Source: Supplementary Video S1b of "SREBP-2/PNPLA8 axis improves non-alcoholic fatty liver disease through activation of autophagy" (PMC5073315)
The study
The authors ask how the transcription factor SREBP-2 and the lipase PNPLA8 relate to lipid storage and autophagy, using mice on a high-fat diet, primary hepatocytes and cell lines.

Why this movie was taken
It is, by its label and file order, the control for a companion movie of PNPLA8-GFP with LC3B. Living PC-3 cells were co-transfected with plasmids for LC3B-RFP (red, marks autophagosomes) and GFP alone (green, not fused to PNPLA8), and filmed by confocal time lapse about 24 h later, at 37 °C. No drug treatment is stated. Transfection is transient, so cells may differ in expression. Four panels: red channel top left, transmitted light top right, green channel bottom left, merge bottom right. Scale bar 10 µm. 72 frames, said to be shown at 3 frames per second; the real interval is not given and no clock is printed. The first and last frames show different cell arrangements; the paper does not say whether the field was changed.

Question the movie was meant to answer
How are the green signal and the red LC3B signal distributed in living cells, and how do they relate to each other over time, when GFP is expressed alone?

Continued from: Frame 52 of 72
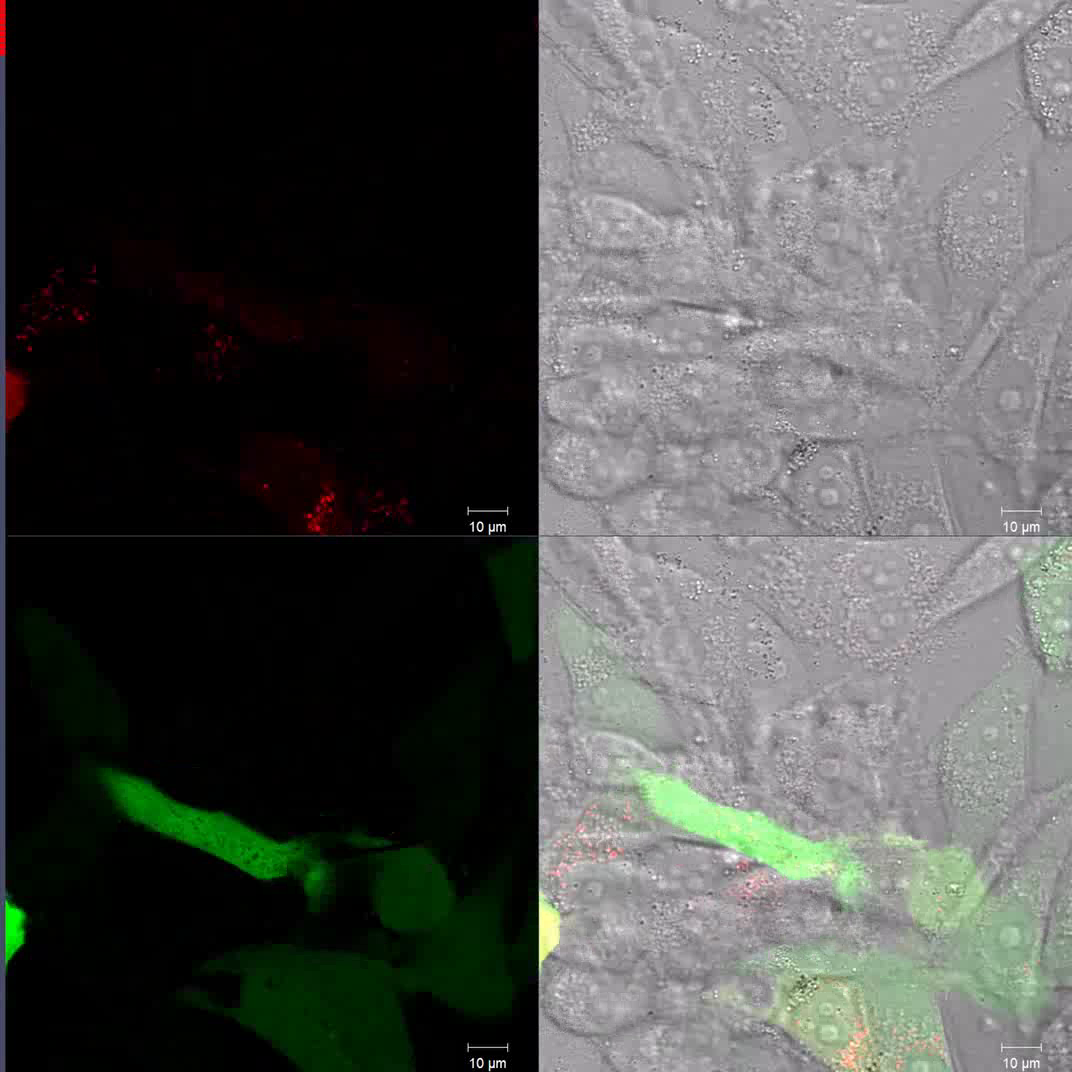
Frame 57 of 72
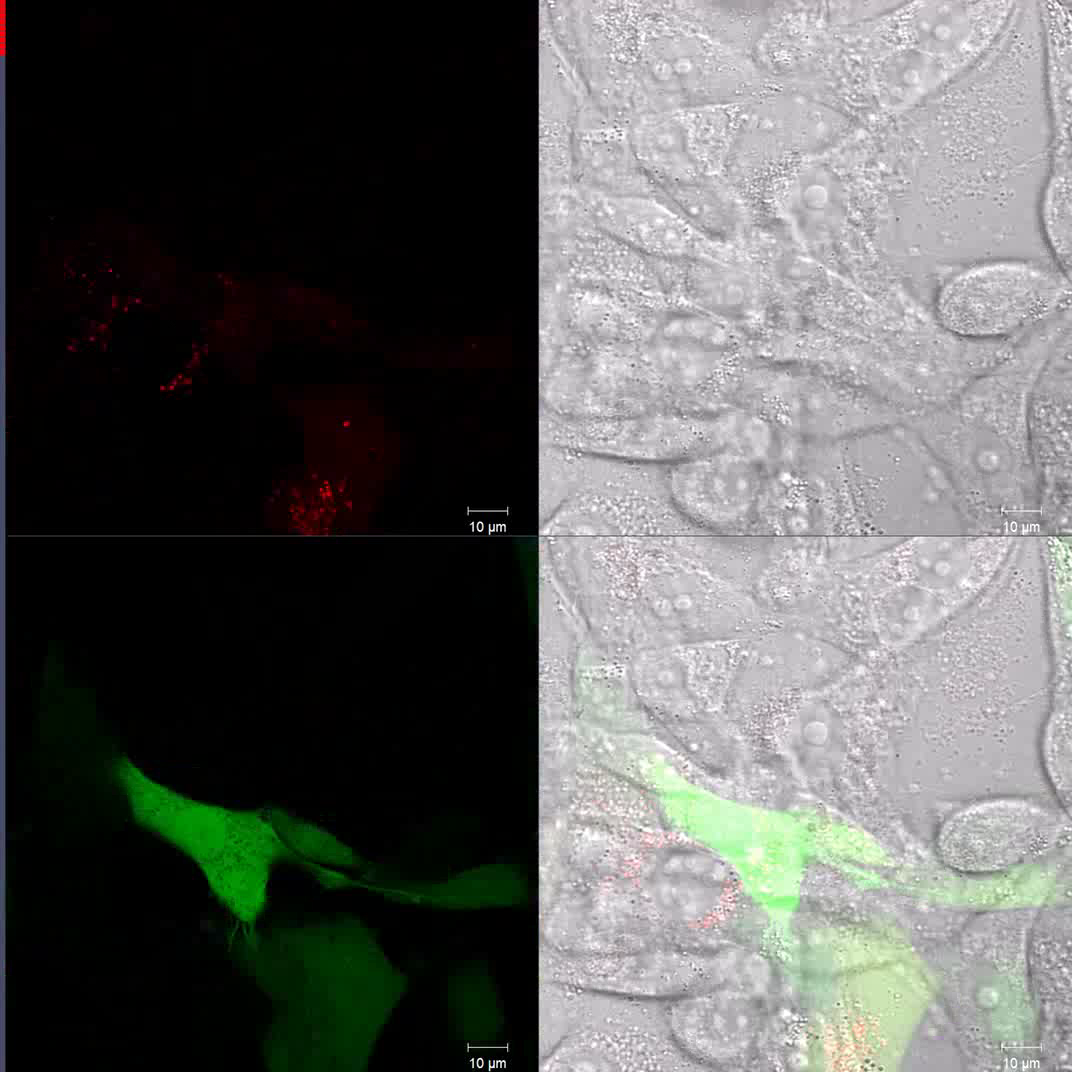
The brightest cell abandons its spindle form and builds a new front at its lower end. That end swells over several frames, then extends a lobe tipped with fine GFP-filled spikes toward the bottom GFP cell. Actin-driven protrusion with exploratory filopodia fits best. The contacted cell returns as a spindle alongside it, supporting concealment or lost focus rather than damage, while the dimmer cell stretches from a disc into a long, thin body.

The LC3B-RFP puncta in the GFP-poor region fade midway and return in curved rows flanking a rounded body, with no matching GFP. The bottom cell's cluster also weakens, then reappears as a looser patch with one bright, isolated punctum. GFP stays smooth there, so recovery again argues against simple clearance, and neither structure recruits GFP.

At the right, a cell rounds into a smooth oval. It may be the faint-GFP cell that rounded before, but identity is uncertain; mitosis is possible, though no division is visible.

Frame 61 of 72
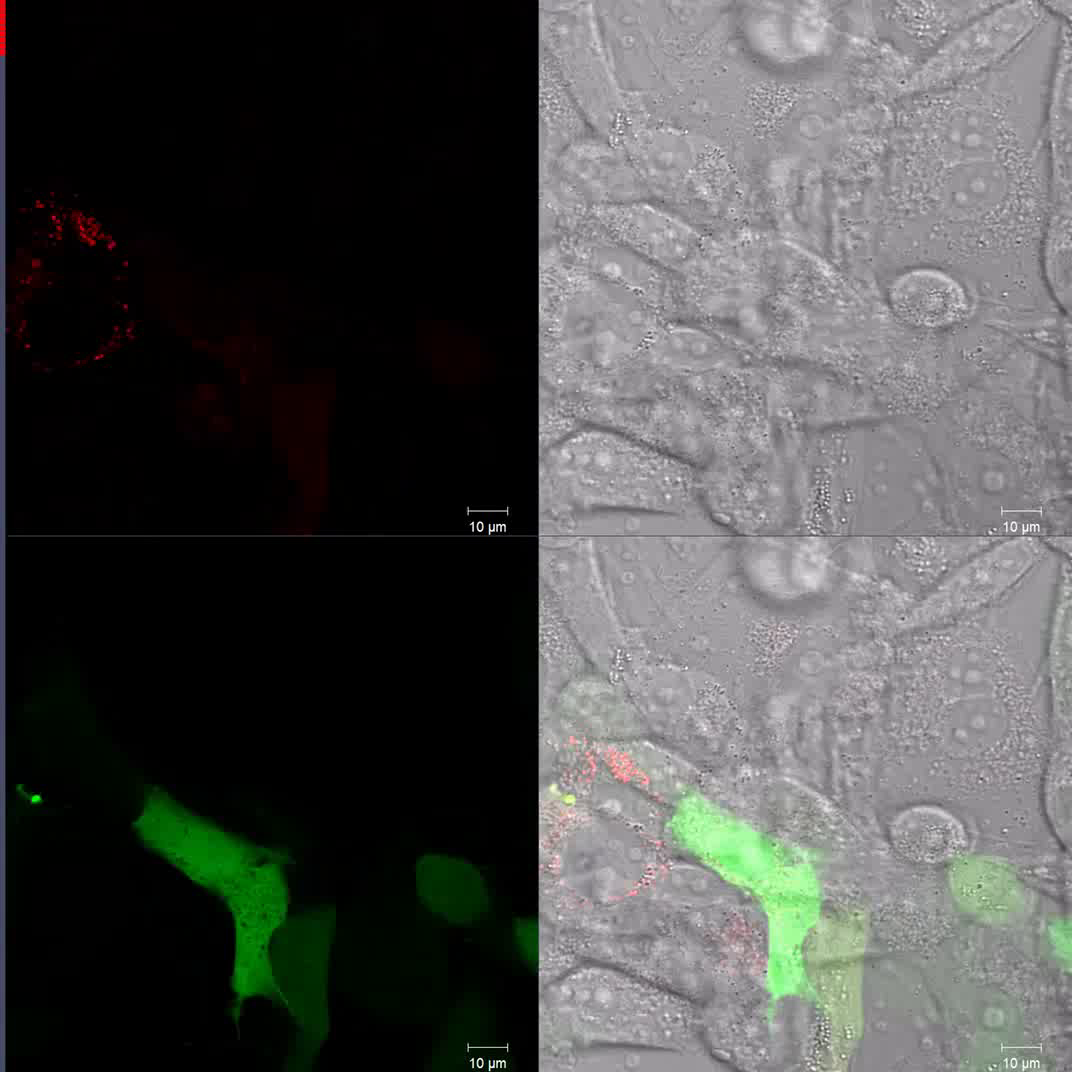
The brightest cell turns its probing front into a full limb. The fine spikes and a thin, swollen-tipped process give way to a blunt end, which pushes downward and finishes as a broad, forked foot beside the bottom GFP cell, as expected of actin-driven extension stabilised by adhesion. The smooth, nucleus-like GFP patch stays in the upper part, while the limb has grainy cytoplasm only, so it reads as one cell reaching out. The bottom cell narrows to a strip and its LC3B-RFP puncta slip out of view, so this is no evidence of clearance. The dimmer cell's long process thins to a thread and disappears while its body rounds, probably through detachment and contraction.

In the GFP-poor region, LC3B puncta spread from rows into a nearly complete ring around a large nucleus with several nucleoli, with a dense patch above it. At the left edge of this ring, a very bright GFP focus appears, partly overlapping LC3B. The stronger LC3B patch lacks it, so bleed-through fits poorly; its intensity matches the very bright co-expressing cell last seen at this edge, so it is probably the tip of such a cell sliding in, with an engulfed fragment or an aggregate less likely.

The oval cell rounds further without visible division.

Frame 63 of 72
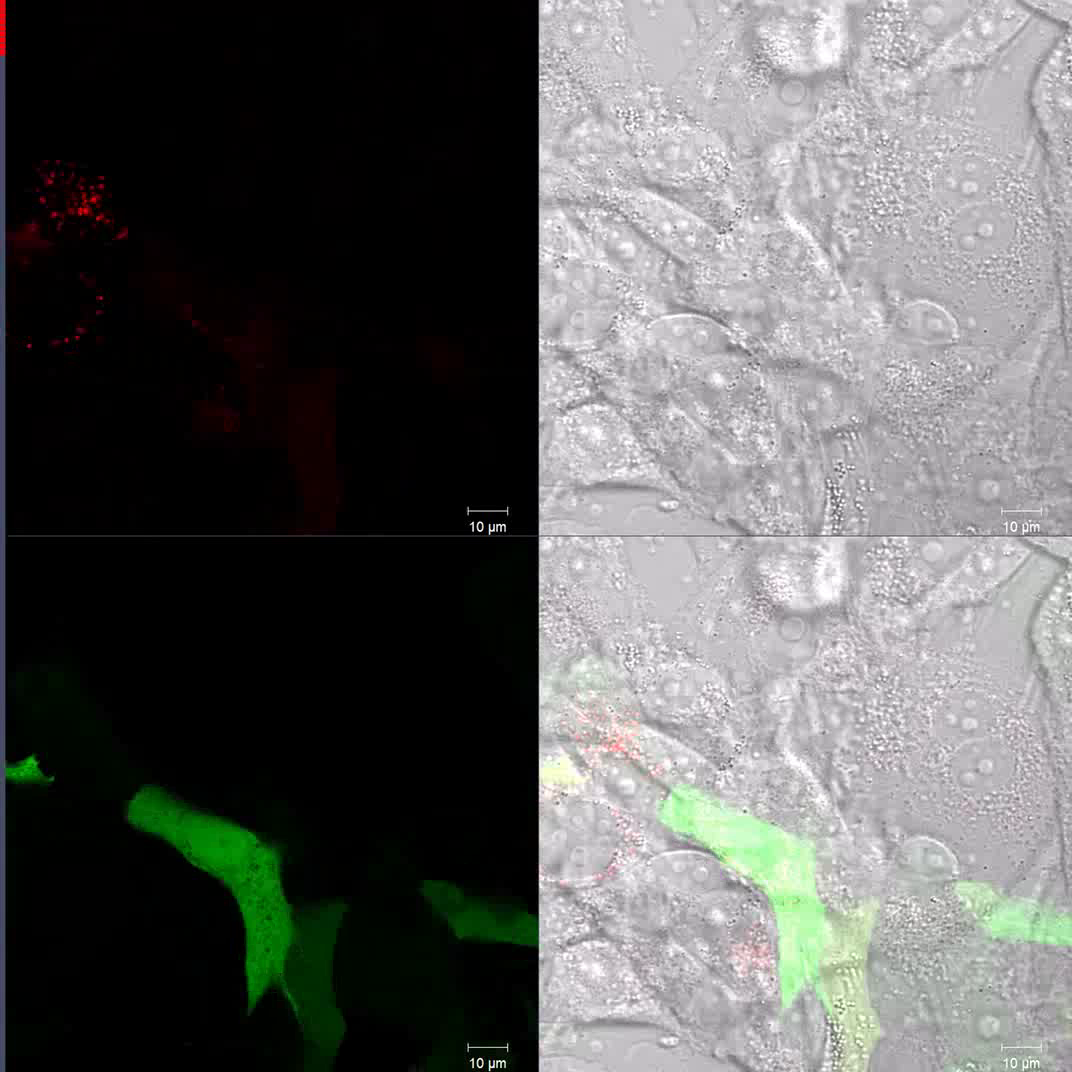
A GFP-rich cell pushes in at the left edge: the bright GFP focus beside the LC3B-RFP ring becomes a thin streak, then a broad, pointed wedge containing diffuse LC3B-RFP as well. This fits the tip of a co-expressing cell sliding over or beside its neighbour, so the overlap there comes from two cells and says nothing against GFP's independence. The LC3B ring opens to a partial arc and the patch above it loosens into scattered dots, without GFP following.

At the right, the dimmer disc narrows as the right-edge GFP cell reaches it, ending as one tapered profile with little diffuse LC3B-RFP. The newcomer probably covers or displaces the disc, though two parts of one cell joining in view is possible. The brightest cell keeps its forked foot while its outline smooths. The oval cell now shows an apparent nucleolus and a flatter outline, which argues against mitosis.

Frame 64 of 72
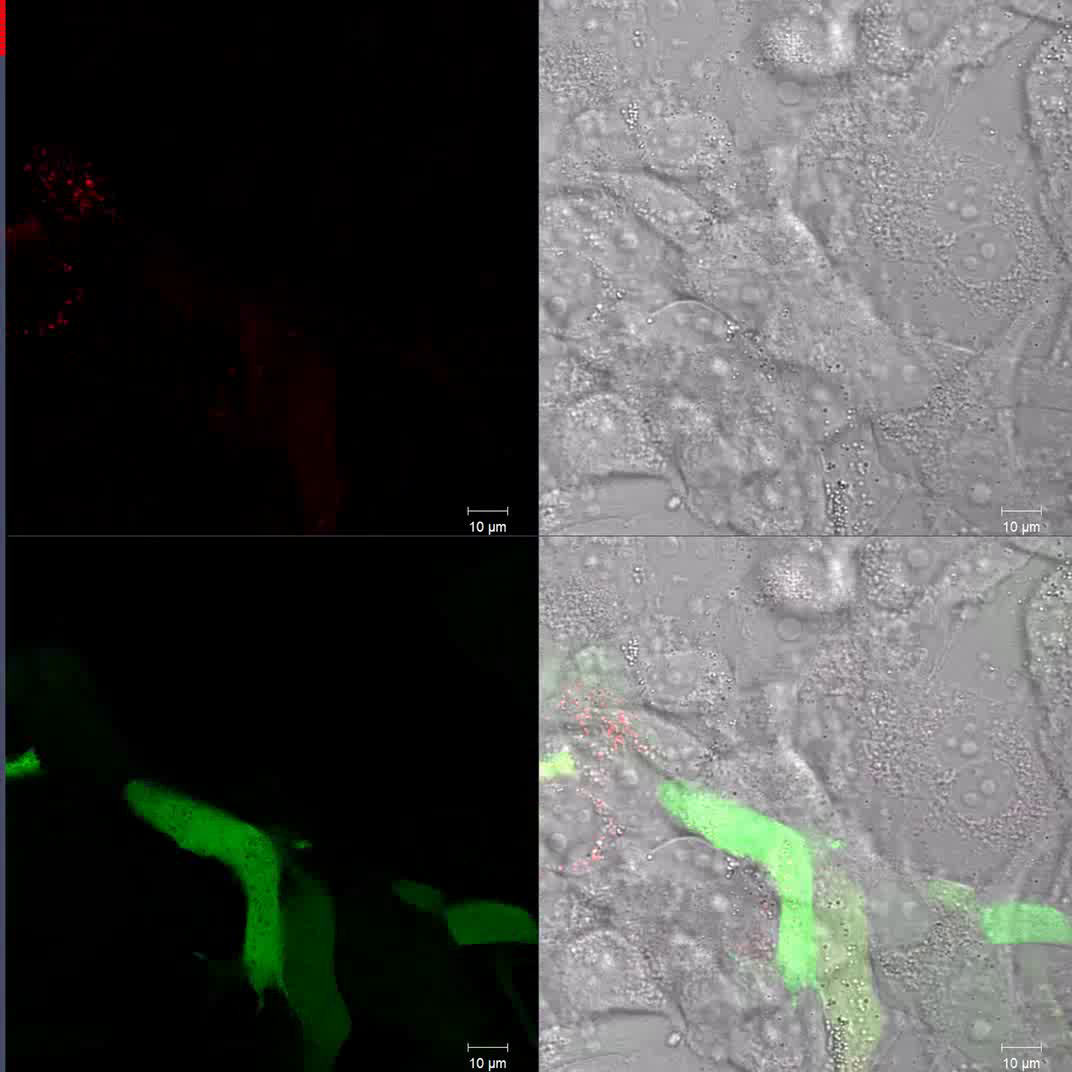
The two GFP-positive profiles at the right now resolve as a small, dimmer lobe and a brighter, blunt body joined only at a narrow contact. The abrupt brightness step fits two cells with different GFP levels better than one continuous cell, favouring my covering-or-displacement reading, though a thin neck between thick and thin parts of one cell is possible.

The brightest cell gives up its forked foot, keeping a blunter end with short spikes, so that foot was not a lasting anchor. Adhesions there probably released as actomyosin pulled the edge in. A small GFP-filled spur appears beside its bend, either a new protrusion or membrane left behind.

LC3B-RFP keeps its partial arc around the GFP-poor nucleus and its scattered patch above, while the co-expressing wedge at the left edge blunts without GFP spreading into either. The oval cell no longer stands out as a raised body, which suits flattening or a focus change and gives no support for mitosis.

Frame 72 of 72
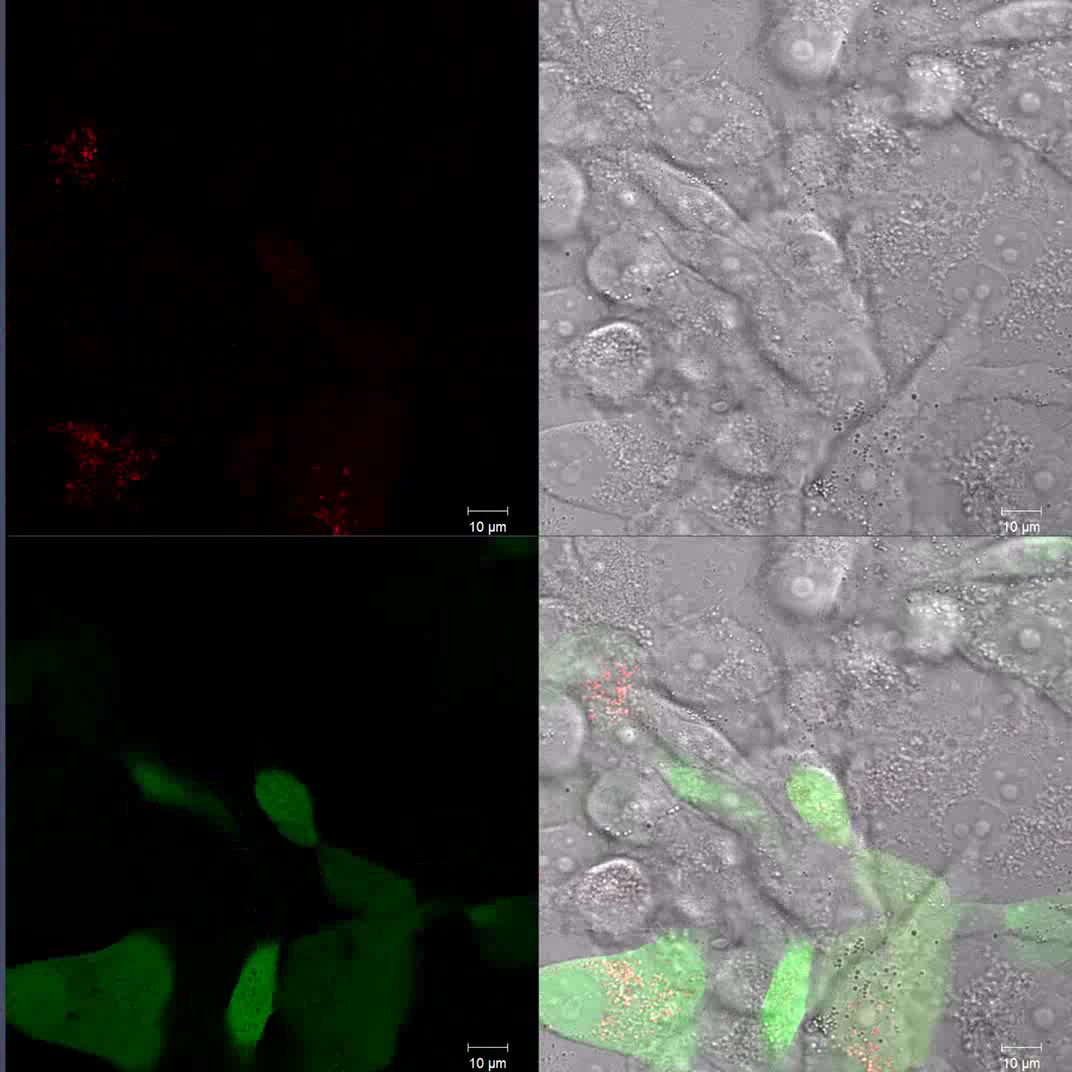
The long, bent GFP-bright cell is stretched until it all but breaks. Its bend thins to a continuous GFP-filled strand, which then dims to wisps spanning roughly 20 µm between two compact bodies. Both bodies have the same GFP level, the strand joined them, and only the upper one shows a smooth, nucleus-like GFP patch, so this fits one cell torn or nearly torn by its own traction, its two ends pulling apart while the middle is drawn into a tether. Without mitotic rounding beforehand, division fits poorly; two closely matched, apposed cells remain possible, and whether the tether is finally cut is not resolved. In other migrating cells such tearing leaves one nucleated and one enucleate piece (PMC10723291). The upper body later blurs and dims, probably leaving the focal plane. Nearby, a GFP-positive sliver, possibly the formerly contacted cell, returns and fills out into an oval.

At the right, the brighter body thins and withdraws while the dimmer one spreads, which strengthens the two-cell reading.

A large cell entering at the lower left gives a strong closing control: LC3B-RFP forms many cytoplasmic puncta, while high GFP fills the cell, including its nucleus, without matching dots. Puncta also reappear in the broadening bottom cell amid smooth GFP. The LC3B arc disappears from view and the upper patch compacts, possibly through movement or focus. GFP alone shows no consistent LC3B recruitment, but autophagic flux remains untested.

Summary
LC3B-RFP reports cytosolic LC3B and, as puncta, mostly autophagosomes or autolysosomes, though LC3B can aggregate. GFP alone acts as a soluble filler. Only frame numbers time these events, because the real interval is unknown.

At frame 1, GFP fills cytoplasm and nuclei while LC3B puncta gather beside nuclei, as in the faint-GFP central cell. The PC-3 cells then migrate, overlap and exchange neighbours. The central cell's puncta tighten by frame 10, loosen by 19 and fade by 29; other clusters shift, vanish and return through frames 32–57. Microtubule transport, shape change and focus could all contribute, so fading is not proof of clearance. The bright cells separate to a narrow contact by frame 29. The brightest cell crawls about 25 µm one way until 41, reverses by 45 to meet its former partner, and builds a new limb by 61. From 65 to 72 that bent cell is drawn into two bodies joined by a thinning strand, probably one cell stretched or torn rather than a division. Newly entering cells repeat the same pattern: smooth GFP with separate LC3B puncta.

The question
The movie answers the question partly: clearly for distribution, less so for how individual structures behave over time. GFP alone stays diffuse through cytoplasm and nucleus, while LC3B-RFP forms cytoplasmic puncta that usually have no matching GFP dots. Over all frames, GFP at LC3B puncta in GFP-positive cells equals its surroundings (median ratio 1.01), and only about 6% of puncta exceed 1.3-fold, against 3% for spots placed a few micrometres away. In the companion movie, PNPLA8-GFP is itself punctate, with a median of about 1.6-fold at LC3B puncta and two thirds above 1.3-fold. That contrast suggests that the overlap there is not a general property of GFP, although each movie is one field and the companion has higher magnification and dimmer GFP. The same puncta recur between frames, so these counts are not independent. Frames 1, 33 and 72 show the separation best, especially the lower-left cell at 72, where strong GFP could not be mistaken for poor expression. Mixed merge signal often comes from diffuse co-expression or overlapping cells (1, 29, 47, 63). Small GFP specks on LC3B puncta are real but limited exceptions in several cells (frames 1–27 and 32–52). Drifting cells and focus prevent puncta tracking. Neither overlap nor puncta number measures autophagic flux or what PNPLA8 does to it.

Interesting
First, a few cells hold GFP specks on LC3B puncta (for example the central cell at 14, the right-edge cell at 32–41 and the dimmer cell at 49). Bleed-through is unlikely, because equally bright puncta in the same cells and in GFP-poor cells show no such signal; that also argues against general autofluorescence of these compartments. Engulfed cytosol not yet acid-quenched, or trapped GFP in aggregates, is a guess. Single-colour and untransfected controls, a lysosomal marker and bafilomycin would separate these.

Second, the spread bright cell at frame 29 has GFP-dark cytoplasmic holes and a brighter nucleus. The holes are confidently GFP-excluding, but calling them lipid droplets or vesicles is a guess. A far-red lipid dye with a lysosomal marker would identify them. This matters because a lipase reporter might look enriched merely around such excluded spaces.

Third, LC3B clusters pack and disperse as cells change shape: the central cluster's radius goes from about 4.5 to 3.6 and then 6.5 µm (frames 1, 10, 19), and others rearrange at 45–57. Migration may reposition autophagic vesicles along microtubules; I am fairly sure of the rearrangement but not of the cause. Fast z-stacks with labelled microtubules and centrosomes, then nocodazole or dynein inhibition, would distinguish transport from focal changes.

